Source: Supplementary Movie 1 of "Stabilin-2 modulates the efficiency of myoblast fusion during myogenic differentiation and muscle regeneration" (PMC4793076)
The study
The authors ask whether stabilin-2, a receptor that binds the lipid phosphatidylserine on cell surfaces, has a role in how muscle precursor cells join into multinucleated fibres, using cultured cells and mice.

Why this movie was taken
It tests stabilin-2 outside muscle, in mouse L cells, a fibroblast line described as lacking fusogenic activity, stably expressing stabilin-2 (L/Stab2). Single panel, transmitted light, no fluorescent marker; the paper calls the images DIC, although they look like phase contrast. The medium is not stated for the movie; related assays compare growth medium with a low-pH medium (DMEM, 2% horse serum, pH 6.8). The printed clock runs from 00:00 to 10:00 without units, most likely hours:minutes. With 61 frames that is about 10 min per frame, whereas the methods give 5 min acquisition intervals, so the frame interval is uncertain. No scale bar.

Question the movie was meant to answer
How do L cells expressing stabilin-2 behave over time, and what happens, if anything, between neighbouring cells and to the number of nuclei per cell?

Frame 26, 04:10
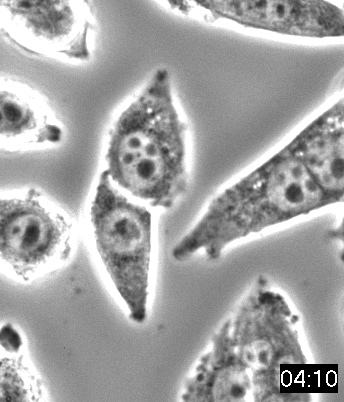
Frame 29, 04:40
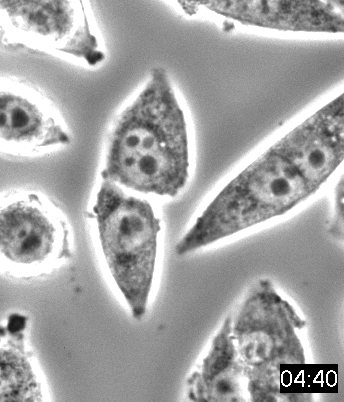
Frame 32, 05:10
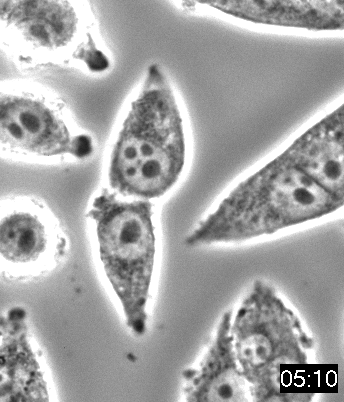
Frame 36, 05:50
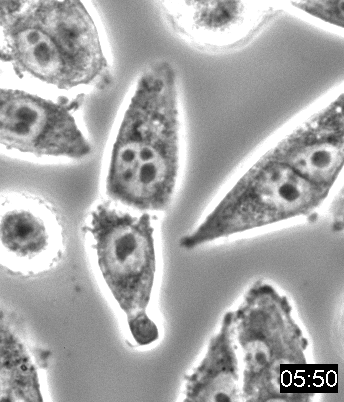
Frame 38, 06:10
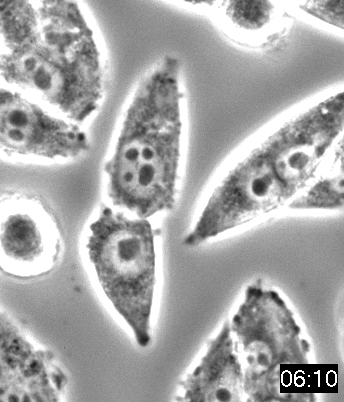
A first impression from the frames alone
A persistent granular, knobbly cap lies on only one side of the future fusion site, and the nucleus wraps around similar material just after merger. Seen: from about 04:00 to 06:40 the spindle keeps a dark, granular, blebby patch at its end facing the seam, while the oval cell's facing margin is usually smooth. At 06:50 the seam is gone, a small dark bump remains on the same flank, and the spindle's nucleus is hook-shaped, with dark granular cytoplasm in its concavity. By 07:00 the nucleus is round again. Established: in fly myoblasts one partner builds an invasive actin focus against the other. Inference: the cap may be a one-sided pre-fusion structure, or an organelle cluster that later indented the nucleus. The notes attributed the indentation to inflowing cytoplasm; this is another source for it.

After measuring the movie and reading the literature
Moving nucleus appears hooked around granules after fusion
In the one cell merger that could be followed, a nucleus moved towards its new partner and for a single frame looked hooked around a clump of dark granules that had sat at that cell's end since it lost a long process; what the clump is made of and whether it helps fusion are untested.

What could not be tested comes first: there is one fusion event, no other movie, no stabilin-2-negative movie, no label and no depth. Two attempts to measure the hooked nucleus by shape failed, so the hook rests on sight in one frame.

Two fibroblasts lie end to end and merge between frames 41 and 42. A dark granular cap sits on the spindle's upper-left shoulder. Its darkest patch is darker than the oval cell's facing side in 18 of 18 frames and darker than cytoplasm behind its own nucleus in 15 of 18. Texture is higher than at the oval's facing margins in 14 and 15 of 17 frames. The one-sidedness between cells is therefore real for this pair. How far the cap extends along the spindle's own end is unsettled, because two methods disagree.

The cap has an ordinary history. The spindle's long upper process is present to frame 22 and gone at 23; the granular shoulder is at that blunt end from frame 24. I infer a retraction remnant with crowded organelles. Similar granular caps occur at one neighbour's free tip, which keeps a seam to its neighbour to frame 60. In a tight window, however, that tip is as dark in 32 of 61 frames and only 7 of 18 matched frames, fewer than I first counted. So caps are not unique to this seam, but equal frequency is not shown. An invasive actin structure, known in fly and mouse myoblasts, is not excluded.

In frame 42 the nucleus looks like a C with granular cytoplasm in its opening. Across merger it moves about 54 px towards its partner while the dark band moves about 10 px; glass specks are stable within about 2 px. The band lies between nucleus and seam at frame 41 and beyond the nucleus at frame 43. The reader is probably right that the cap supplied this material. I favour the nucleus passing slow granules over granules or inflow being pushed into it, but the force and route are unseen. The frame-42 flank bump fits the old seam edge better than the cap.

Fig. 3i shows the event as proof of fusion and its stills skip the hooked frame; Fig. 7e,f show only stained counts for L/Stab2 cells, and the supplement legends read do not show L cells. Movement of a new nucleus to its partner is known in muscle. What remains new is one unlabelled example, testable by three-dimensional imaging each minute with actin, centrosome and Golgi labels.

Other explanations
1. One-sided pre-fusion invasive actin structure (about 0.15). For: cap darker than the oval's facing side in 18/18 frames; one-sided actin protrusions are established in fly and mouse myoblasts. Against: broad, long-lived (frames 24-41), follows process loss, spreads on to a free flank, no finger seen entering the oval cell. The oval cell was the knobblier partner in frames 8-22 without fusing. A free tip at lower right, with a seam still visible at frame 60, also carries dark granular caps. My first count for that tip (42/61 frames at or below the cap median) used too large a window; restricted to the tip it is 32/61, or 29/61 in a smaller box, and only 7/18 in matched frames. So caps occur at one free edge, but less constantly; the reader's refutation (equal frequency) is only partly met, n = 1 comparison cell.
2. Inflow from the oval cell dented the nucleus (about 0.2). For: coincides with merger. Against: dark band already in the spindle near the same place at frame 41 and beyond the nucleus at frame 43.
3. Projection or rotation without a true dent (about 0.25, overlaps others). For: no depth, failed shape numbers, nucleolus forms part of the dark bar. Against: bright C-shaped rim by eye.
4. Centrosome/Golgi cluster as the granules: untestable, compatible with the main explanation.

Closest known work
Nearest opened: PMC9917663 (review citing Cadot 2012, not opened): nucleus of a newly fused myoblast moves to central nuclei by dynein. Same: prompt movement to the partner nucleus. Differs: muscle; no hooking round granules in passages read.
PMC4256407 (opened): fly asymmetric actin foci and fingers. Same: one-sided. Differs: labelled actin, fingers into the partner.
PMC12854672 (opened): mouse invading and receiving muscle cells, with labelled actin fingers.
PMC5461499 (opened): fibroblasts fused by myomaker and myomerger; no cap or bent nucleus in passages read.
PMC2788420 (opened): heterokaryon nuclei gain centrosome proteins over hours.
PMC7244324 and PMC5550915: search results only. PMC3631436: not available.
Left as new: one unlabelled example of a nucleus apparently hooked round a granular clump while moving to its partner in a fused L/Stab2 pair.

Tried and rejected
Flood-fill cell segmentation leaked. Ray casting errs at blebs and on bright nucleoplasm. Template drift hit its search limits and was replaced by glass specks. Minimum search at sigma 3 locked on nucleoli, redone excluding them. Lower-right comparison with a large window (42/61) corrected to 32/61 and 7/18. Solidity and rim-gap tests of the hook did not work. Upper-left cells show two nuclei during frames 33-42, but edge entry, rounding and focus bar them as a second fusion. Searches on nuclear deformation in fusion gave nothing relevant, weak evidence of absence.

